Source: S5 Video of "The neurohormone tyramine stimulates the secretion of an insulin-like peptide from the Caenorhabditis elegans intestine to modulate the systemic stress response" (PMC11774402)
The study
The authors work with the nematode Caenorhabditis elegans and ask how tyramine, a neurohormone released during the worm's flight response, acts on the intestine and on resistance to stress. Part of the work measures calcium in the intestine of worms placed on tyramine.

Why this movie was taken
It is the itr-1 mutant example in a set that also includes wild-type and tyramine receptor mutant worms. itr-1 encodes the IP3 receptor, which releases calcium from stores inside cells. A freely moving young adult expressing the calcium sensor GCaMP6 in the intestine is on agar with 30 mM tyramine, after 5 min of acclimation. Single panel: brightfield in grey, with the GCaMP signal apparently overlaid in green (brighter when calcium rises). 5× objective; acquired at 15 frames per second, recordings of about 5 min. Playback speed and scale are not given, and there is no clock or scale bar. The caption does not say whether food is present; the text suggests not.

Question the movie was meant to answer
In an itr-1 mutant on tyramine, does intestinal calcium change over time, and if so where and how often?

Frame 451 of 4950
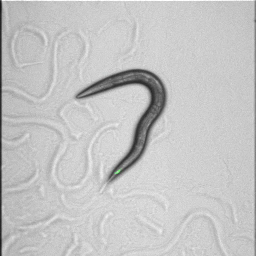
The C. elegans intestine is a tube of 20 large epithelial cells, mostly paired in rings around a lumen and linked by gap junctions. In fed wild-type worms, known work shows that IP3 opens ITR-1 channels on the endoplasmic reticulum about every 45 to 50 s. Calcium rises first in the posterior cells, spreads forward, and times the posterior body contraction that opens each defecation cycle. Reduced ITR-1 function slows or abolishes this rhythm. Tyramine, released by neurons during flight, can reach the gut as a hormone; a Gq-coupled receptor there would be expected to raise IP3. The movie tests what calcium activity remains when the IP3 receptor is impaired.

At this moment the GCaMP6 signal is confined to a small patch at the posterior end of the intestine, just in front of the rectum and the whip-like tail. The rest of the gut, up to the blunt head, shows none above the display threshold. This patch could be raised calcium in the last intestinal cells, where waves normally begin, or a steady baseline where the sensor is most strongly expressed; one frame cannot separate them. The worm holds one deep bend and a shallower posterior one, a posture consistent with crawling, though a single frame cannot show whether it is moving.

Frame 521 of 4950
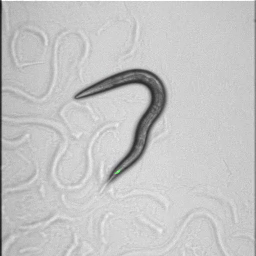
The posterior intestinal cells hold a nearly constant calcium signal: the GCaMP6 patch stays in the same place, varies only slightly in size, and does not spread forward. If each movie frame is one acquired frame, about 4.7 s have passed. In wild-type worms a calcium spike typically rises and falls over several seconds, so this steadiness favours a resting signal where the sensor is strongest over an active wave. The interval is only a tenth of a normal cycle, however, so it cannot show that the rhythm is lost. The tail region does not visibly shorten either, so there is no sign of a posterior body contraction.

The worm is not crawling, despite its bent posture; only the head tip reaches forward slightly. Exogenous tyramine is known to immobilize worms by acting on receptors in neurons and muscle, which probably explains the stillness, although a spontaneous pause is possible.

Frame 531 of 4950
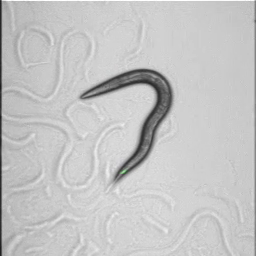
The intestine shows no new calcium event: GCaMP6 signal stays in the same small patch in the last posterior cells, and its slight change in texture is no larger than frame-to-frame flicker. It neither spreads forward nor coincides with shortening of the tail region. The worm is also still, because its body and the old tracks in the agar shift together, meaning the stage or view moved and the animal did not crawl.

The worm footage starts at frame 451, after a title card that gives playback as 10x; its 4500 frames at 15 frames per second make 300 s, matching the stated recording length, so this interval is probably about 0.7 s. That is too short to test for a slow rhythm. The steady patch remains compatible with resting calcium where the sensor is strongest, and says nothing yet about whether impaired IP3 receptors have abolished the waves or only delayed them.

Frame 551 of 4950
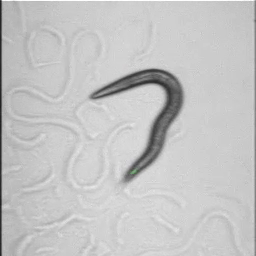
The intestine again shows no sign of a calcium wave: GCaMP6 signal stays in the last posterior cells and none appears farther forward. The patch dims, but the tail and cuticle blur at the same time, so a focus change explains the loss better than falling calcium in those cells. This stretch therefore cannot be used to judge small changes in calcium level.

The posterior body muscles do not visibly contract either. The whip-like tail seems to vanish, but it fades out of focus, while the distance between the GCaMP6 patch and the body bends stays the same. The worm also remains still, since it and the old tracks again shift together.

About 1.3 s have probably passed, and under 7 s since the first note. The quiet gut fits impaired IP3-dependent release, but equally fits the silent period between wild-type spikes.

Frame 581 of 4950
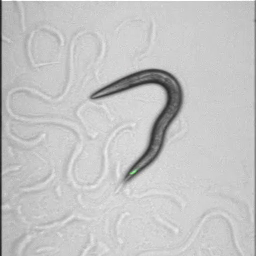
The posterior intestinal cells regain their earlier GCaMP6 signal as the tail and cuticle come back into focus, which supports the earlier reading that the dimming was optical and not a fall in calcium. Most of the recovery is abrupt and coincides with the refocusing. The patch then looks slightly brighter and longer towards the end. This could be the start of a small calcium rise in the last cells, but body detail also softens a little as focus shifts again, so it does not yet count as an event.

No signal appears in the cells farther forward, so no wave is passing along the gut. The whip-like tail is visible again at its former length and the body bends hold their place, so there is no posterior body contraction and no crawling. About 2 s have probably passed, and under 9 s since the first note, still well short of one wild-type cycle.

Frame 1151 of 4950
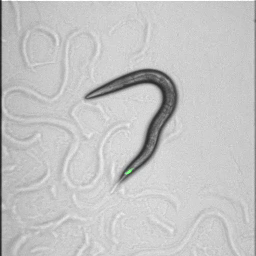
The last posterior intestinal cells undergo several small calcium rises that stay local. Their GCaMP6 patch brightens and shrinks back three times, about 10, 19 and 29 s into this stretch, each rise lasting several seconds and the third being the largest; afterwards the patch stays a little brighter than at the start. The tail and cuticle remain equally sharp throughout, so refocusing does not explain these rises, though a slight tilt of the tail could contribute. Residual ITR-1 activity could produce them, as could calcium entry through plasma-membrane channels; the movie cannot distinguish these.

No signal appears in the cells farther forward, so none of these rises becomes a visible wave. The body bends and tail length also hold, with no posterior contraction or crawling. About 38 s have probably passed, and 47 s since the first note, close to one fed wild-type cycle. The absence of a wave fits impaired IP3-dependent release. Tyramine and lack of food explain it less well, because the companion wild-type worm on tyramine without food fires full waves every 26-37 s.

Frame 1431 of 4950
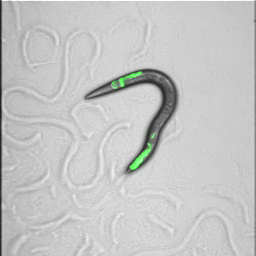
The intestine now fires a strong calcium spike, so this itr-1 mutant has not lost the response. The last posterior cells first show one more small local rise that subsides. Then they flare within about 0.6 s, and over the next 2-3 s GCaMP6 crosses threshold cell by cell ahead of them, so the wave starts at the posterior end and spreads forward. About 1 s after the flare, while the posterior signal is still almost confined to the last cells, a separate strip lights up in the anterior gut, followed by the most anterior cells just behind the pharynx. The mid-gut stays below threshold, either because its calcium has not yet risen or because the sensor is weaker there.

The tail end is pulled forward from within about 1 s of the flare while the bends and tracks hold still, which fits a posterior body contraction triggered by calcium-driven proton release from the gut. Residual ITR-1 function probably supplies the release, since severe loss of the receptor is known to abolish the rhythm (PMC2409367).

The spike begins about 63 s after the first note and is the first full one; the preceding local rises did not spread.

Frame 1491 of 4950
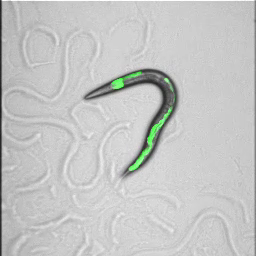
The calcium spike now travels forward as a wave, moving from the posterior intestinal cells into the mid-gut over about 4 s. GCaMP6 crosses threshold in successive cells, first just ahead of the original patch, then in stretches reaching the deep bend. The advance is uneven, probably because each cell must release its own calcium once IP3 or calcium arrives from its neighbour through gap junctions. Impaired ITR-1 therefore still supports regenerative spread here.

The most anterior cells brighten further within the first 1.5 s, before the mid-gut does, so the visible front cannot have triggered them. They may fire independently, or a wave below threshold may have passed first. The companion wild-type worm on tyramine shows the opposite order, with the anterior cells rising about 1-2 s after the mid-gut.

The posterior body is shortest about 2 s into this stretch, by roughly 5% of body length, and then begins to extend again while the posterior gut becomes slimmer, consistent with the posterior body muscles relaxing after contraction. No expulsion is visible.

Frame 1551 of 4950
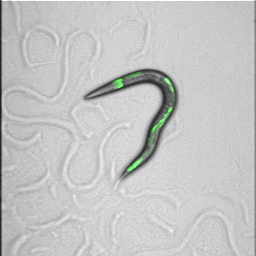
The calcium wave reaches its forward limit and the gut begins to recover. GCaMP6 strengthens in the mid-gut cells at the deep bend over the first 1-2 s and then holds, while the posterior cells just ahead of the original patch, among the first to be recruited, dim progressively. This order suits a travelling wave: cells that fire earlier recover earlier, probably because high calcium closes ITR-1 channels and SERCA pumps return calcium to the endoplasmic reticulum. The last posterior cells shrink back toward their resting patch but stay bright, consistent with a higher baseline or sensor level there.

The most anterior cells and the strip behind them fade from about 2-3 s, while the mid-gut is still raised. The stretch between the strip and the deep bend never crosses threshold, so a continuous wave linking the two is still unproven.

The tail extends most of the way back, consistent with relaxation after the posterior contraction, and no expulsion is visible. The impaired receptor thus leaves recovery working, within seconds.

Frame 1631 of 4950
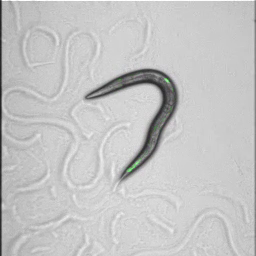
The intestine is now clearing calcium along almost its whole length, bringing this cycle back toward rest. GCaMP6 fades in place with no new front, falling fastest in the first 2 s and then tailing off, as expected when release has largely stopped and pumps, probably SERCA and plasma-membrane pumps, remove what remains. The most anterior cells and those behind the deep bend fall nearly to threshold. The mid-gut cells at the bend, among the last to rise, hold longest and keep a small bright spot, supporting the earlier reading that recovery roughly follows recruitment. The last posterior cells dim too but stay visible, again pointing to a higher baseline or sensor level there.

As the anterior signal falls, the tail makes a second, brief forward twitch, about 11 s after the posterior contraction began; it is over within about 1 s and is roughly a third as large. The head tip then draws back very slightly for 1-2 s. This order fits the later steps of the defecation program, probably enteric muscle contraction with a weak anterior contraction, which are thought to follow the return of anterior calcium to baseline (PMC4657007). In feeding wild-type worms these steps come only about 3 s after the posterior contraction (PMC9120479), so here they would be late. No expelled material is visible.

From the first flare, about 16 s have passed. The next spike will be needed to measure the period.

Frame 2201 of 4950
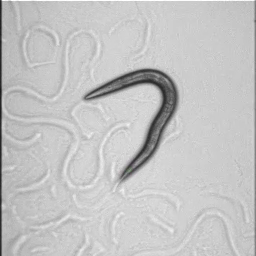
The intestine finishes clearing calcium and goes quiet. Within about 6 s, the mid-gut and most anterior cells fall to threshold or below, and the last posterior cells retreat to a small patch. That patch brightens slightly once more and by about 11 s has dropped to a faint remnant, which dwindles to almost nothing by the end. Pumps therefore bring the last cells down more slowly than the rest, and much of the patch left after the wave was probably raised calcium and not only strong sensor expression. The faint remnant changes only in steps, as a video-compression residue would, so it cannot time the final return to rest; slight softening of the tail may also contribute.

No second wave or posterior contraction appears. About 38 s have probably passed, and just over 50 s since the spike began, slightly beyond a typical fed wild-type period. A spike as long as the last would have been seen, so the next cycle is delayed. Impaired ITR-1 could slow recovery of the release machinery or the build-up to threshold. Lack of food or tyramine is a less likely cause, because the companion wild-type worm on tyramine without food cycles every 26-37 s.

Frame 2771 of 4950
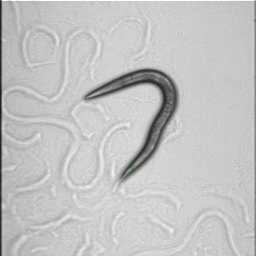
The last posterior intestinal cells fall silent, then fire again, but this time the calcium rise stays local. Their faint GCaMP6 patch is below threshold for about 19 s, returns brightly within about 2 s, holds for a few seconds and then drops to a dimmer, fairly steady level. The tail keeps the same sharpness across this change, so refocusing does not explain it and the transient is real.

These cells are the known pacemaker region. Weak ITR-1 release may start here yet fail to recruit the cells in front, although calcium entry through plasma-membrane channels could also produce the rise. Such a failure need not be caused by the mutation: the companion wild-type worm on tyramine also shows small posterior rises that do not spread. The rest of the gut stays dark, the tail does not visibly shorten and the worm stays still.

The rise comes about 77 s after the first spike began, and like the small rises before that spike it remains in the last cells.

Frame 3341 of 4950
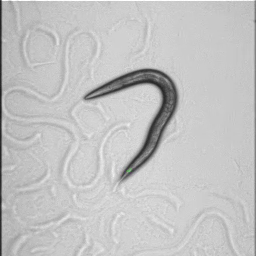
The last posterior intestinal cells produce two more local calcium rises without starting a wave. Their GCaMP6 patch brightens about 13 s into this stretch, fades almost to threshold, then brightens again at about 31-32 s to much the same peak, each rise lasting about 4-5 s. The body stays similarly sharp around both, so focus does not explain them. This strengthens the view that the earlier local rises were real calcium activity.

The rises are about 18 s apart, shorter than a fed wild-type cycle, but too few to establish a rhythm. Weakened ITR-1 may still release calcium in these cells while too little IP3 or calcium passes through gap junctions to recruit those ahead; calcium entry remains an alternative source. Local rises alone do not mark the mutant, since the companion wild-type worm on tyramine also has them between its waves. What differs is that the wild type fires a full wave within about 37 s, and this worm does not.

The gut farther forward stays dark, and neither tail shortening nor crawling is visible. No second wave has occurred for about 130 s after the first spike began, so spread fails more often than initiation.

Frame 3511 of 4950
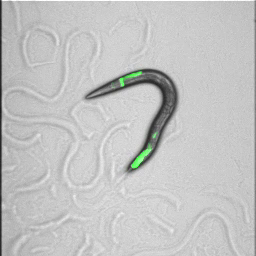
The intestine fires its second full spike, so the itr-1 mutant still cycles, but slowly. For about 7.5 s the last posterior cells stay dim. Then GCaMP6 flares in them within 2 s, and over the next 2 s it spreads forward through the posterior cells to a separate patch short of the deep bend. Probably about 135-140 s have passed since the first spike began, nearly three times a fed wild-type cycle, though one interval cannot establish a period.

The most anterior cells begin to brighten while the posterior signal is still almost confined to the last cells, and the mid-gut between them stays dark. This repeats the earlier pattern, so near-simultaneous firing at both ends is unlikely to be chance, though a wave below threshold could still link them.

As the spike builds, the tail is drawn forward past still tracks, again fitting a posterior body contraction. The local flare about 15 s earlier did not spread, so weakened ITR-1 release probably reaches the threshold for recruitment only occasionally.

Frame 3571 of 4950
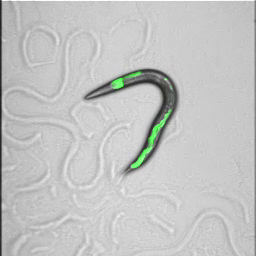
The second calcium wave recruits the posterior intestine and reaches the mid-gut within about 4 s, much as the first did. The posterior patches merge in about 1 s, the front pauses for roughly another second, and then GCaMP6 crosses threshold in small spots ahead of it, which join up nearly to the deep bend. Isolated specks then appear along the bend. This stepwise advance again suggests that each cell fires its own release once its neighbour brings it to threshold, now probably through weakened ITR-1.

At the other end, the strip and band already lit are followed within about 1.3 s by the most anterior cells, just behind the pharynx. The strip had lit first near its front and then lengthened backward as well as forward, so anterior calcium spreads in both directions from a point inside the anterior gut. A wave arriving from behind should have lit the rear of the strip first, so separate firing in the anterior gut is more likely, unless the sensor is simply stronger where the strip began.

The posterior body passes its shortest point, about 6% of body length, and begins to extend again as the posterior gut slims, consistent with relaxation after the posterior contraction; no expulsion is visible.

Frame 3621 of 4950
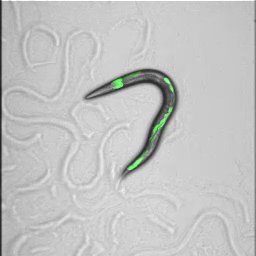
The second wave now reaches its forward limit as the posterior gut begins to recover, repeating the sequence of the first. Cells along the deep bend brighten mainly within the first 1-2 s and then hold, while the stretch between the last posterior cells and the mid-gut front dims steadily, breaking the continuous GCaMP6 band. The last cells stay bright. Earlier-recruited cells again recover first, probably as ITR-1 channels close and pumps clear calcium, so the mutant's weakness shows more in how often waves fire than in how each one ends.

At the front, the strip behind the most anterior cells fades while the bend cells are still raised, and the most anterior cells dim only slightly. The anterior gut thus both rises and starts to fall ahead of the bend, which again suggests that it fires separately, unless bend cells simply cross threshold late.

The tail extends nearly to its final length, consistent with relaxation of the posterior muscles; no expulsion is visible.

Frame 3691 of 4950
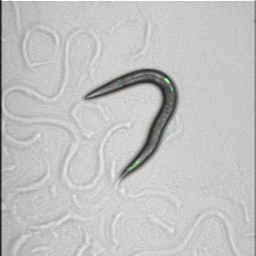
The intestine clears calcium from the second wave, with no new front, so recovery in the mutant again runs much as it did after the first. GCaMP6 fades in place. The strip behind the most anterior cells drops to near threshold within about 1-1.5 s, those anterior cells shrink to faint flecks over 3-4 s, and the band behind the deep bend thins and breaks up over the same time. Release has probably stopped, leaving SERCA and plasma-membrane pumps to remove what remains.

The bend cells, late to rise, stay brightest to the end. The last posterior cells fired first yet also fade slowly, so my rule that earlier-recruited cells recover first does not hold for them. A larger rise, stronger sensor expression or continuing weak release there could explain this.

As the most anterior cells dim, the tail again gives a brief forward twitch of about 1 s, 11 s after this posterior contraction began, matching the delay in the first cycle. The repeat makes it a timed step of the program, probably enteric muscle contraction, although no expelled material is seen and the head holds still this time.

About 14 s have passed since this spike began, similar to the first event, which supports slow initiation, more than slow clearance, as the cause of the long interval.

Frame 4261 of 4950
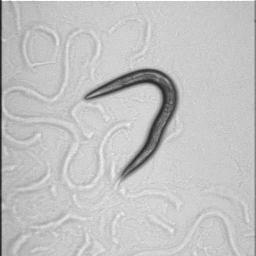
The intestine finishes clearing calcium from the second wave and then goes silent along its whole length. Within about 6 s, the bright bend cells fall close to threshold and the last posterior cells dim strongly. The last cells keep a weak signal that fades out by about 13-16 s. Their slower decline again suits pumps lowering calcium after release has stopped. Faint flecks elsewhere along the gut stay unchanged until they all vanish together at 24 s, which is how a video-compression residue behaves, so they are not evidence of lingering calcium. The body interior stays readable throughout, so defocus is unlikely to be the cause of the dimming.

Because even the last cells go dark, their patch at the start of the movie probably reflected raised calcium more than a fixed sensor baseline.

No new wave, local rise or tail shortening appears, and the worm stays still. About 52 s have passed since the second spike began, already beyond a typical fed wild-type cycle. The repeated long silence fits slow initiation with weakened ITR-1; tyramine and lack of food do not slow the companion wild-type worm in this way.

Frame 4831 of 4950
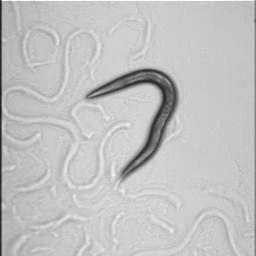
The intestine stays silent from the last posterior cells to the pharynx: no GCaMP6 signal rises above threshold for about 38 s more, making roughly 60 s of darkness and 90 s since the second spike began. That is nearly twice a typical fed wild-type period. It does not show that the rhythm has stopped, because an interval like the previous one would put the next wave after the recording ends.

The local posterior rises seen between the first two waves, from about 77 s, have no visible counterpart here. Initiation in the last cells therefore looks irregular, probably because weakened ITR-1 seldom reaches the release threshold, though a weak rise below the display threshold could have been missed. Photobleaching alone is unlikely to hide a wave, since the second spike was still bright.

The tail does not visibly shorten. Near the end the head tip draws back slightly and the posterior bend sharpens a little, suggesting a small muscle adjustment without detectable gut calcium.

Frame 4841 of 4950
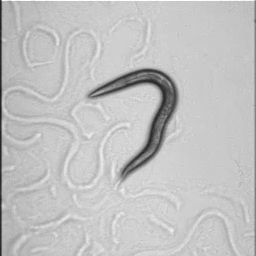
The body wall muscles make a small withdrawal of the head while the intestine stays silent. In about 0.7 s the head tip pulls back against still tracks, and the posterior bend sharpens slightly with the tail tip almost in place, so the body pushes back into its bends more than it travels. This continues the head movement noted just before and could be the start of a brief reversal, driven by motor neurons that tyramine has probably not fully suppressed.

An anterior body contraction of the defecation cycle is less likely, because that normally follows a posterior contraction, and neither tail shortening nor a GCaMP6 rise is visible anywhere along the gut. The movement therefore shows that muscle can act without detectable gut calcium. It adds too little time to change the estimate of the next wave, now about 91 s after the second spike began.

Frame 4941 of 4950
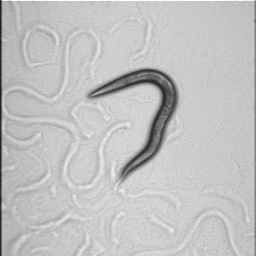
The intestine ends the recording silent: no GCaMP6 signal appears anywhere from the last posterior cells to the pharynx during these roughly 6.7 s, about 98 s after the second spike began. That interval is cut off by the end of the movie, so it gives only a minimum and remains compatible with the earlier gap of about 139 s.

The head stays where it had withdrawn to, the bends hold and the tail does not shorten. The small withdrawal therefore did not develop into the reversal I suggested; it was probably a brief posture adjustment in a largely immobilized worm.

Over 300 s, this itr-1 mutant showed two full spikes and about seven local posterior rises. Weakened IP3 receptors probably still allow spread and recovery, but rarely let the posterior cells start a full wave. The companion wild-type worm on tyramine without food fired nine full waves in the same time, so neither tyramine nor lack of food alone explains the slowness, within the limits of one worm per genotype.

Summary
The C. elegans intestine works as a calcium oscillator. IP3 receptors (ITR-1) release stored calcium in the last posterior cells, gap junctions help recruit the cells ahead, and pumps restore rest. In this itr-1 mutant, release and spread still occur but full spikes are rare. Timed from the first image of the worm (frame 451) at 15 frames per second, the last cells held a small patch of GCaMP6 signal with local rises near 19, 28, 37 and 56 s. A full spike began at 63 s in those cells, recruited the posterior gut and then the mid-gut over about 7 s, and mostly cleared within about 16 s. Three local posterior rises followed near 142, 170 and 188 s, none of which spread. A second spike at about 202 s repeated the sequence. The gut was dark along its whole length by about 230 s and stayed so to the end, at 300 s. The tail shortened by 5-6% of body length with both spikes, fitting a posterior body contraction, and twitched briefly again 11 s later. The worm otherwise barely moved, probably because tyramine immobilizes it.

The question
Yes: intestinal calcium changes over time in this itr-1 mutant on tyramine, so the movie clearly answers whether and where, but only partly how often. Two full spikes (frames 1387 and 3475 onward) lit the posterior cells, mid-gut and anterior cells; frame 3621 shows the second near its full extent. Smaller rises stayed in the last posterior cells (for example frames 1009, 2575, 2998 and 3268). The single interval was about 139 s, and the closing silence lasted at least 98 s from the second onset (frame 4941). The companion wild-type worms were faster: nine waves 26-37 s apart on tyramine without food, and five waves 54-62 s apart with food and no tyramine. Tyramine or fasting alone therefore does not explain the slowness, which fits the longer and more variable cycle known for fed itr-1(sa73) worms, mean 109 s (PMC2409367). One interval in one worm still cannot set a period, and rises below the display threshold could be missed.

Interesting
1. The anterior gut lit up in both spikes about 5 s before the bend of the mid-gut did, starting at one point and spreading both forward and backward. In the wild-type worm on tyramine the order was posterior, mid-gut, then anterior. The anterior gut may fire independently in the mutant, or a wave below threshold may cross the mid-gut. I am confident of the order above threshold, unsure of the cause. Raw, per-cell fluorescence normalized to a second fluorophore, and ablation of mid-gut cells, would separate these.

2. The last posterior cells often rose alone. The wild-type worm on tyramine also showed local posterior rises between its waves, whereas the fed worm without tyramine showed none, so tyramine may promote them and the mutation may mainly reduce how often one becomes a wave. I am fairly confident the rises are real, less so of their source. Count them in many worms of each genotype, restore itr-1 only in the posterior or the rest of the gut, and block plasma-membrane calcium channels.

3. The tail contracted with both spikes in a nearly immobile worm, so gut-to-muscle signalling probably persists on tyramine. The second twitch came 11 s later each time, as anterior calcium fell, and may be a late enteric muscle contraction; in feeding wild-type worms expulsion follows by about 3 s (PMC9120479). I am confident of both movements, unsure that the second is expulsion, since no expelled material was seen. Higher magnification, with mutants of the proton exchanger PBO-4 or with AVL and DVB ablated, would test this.

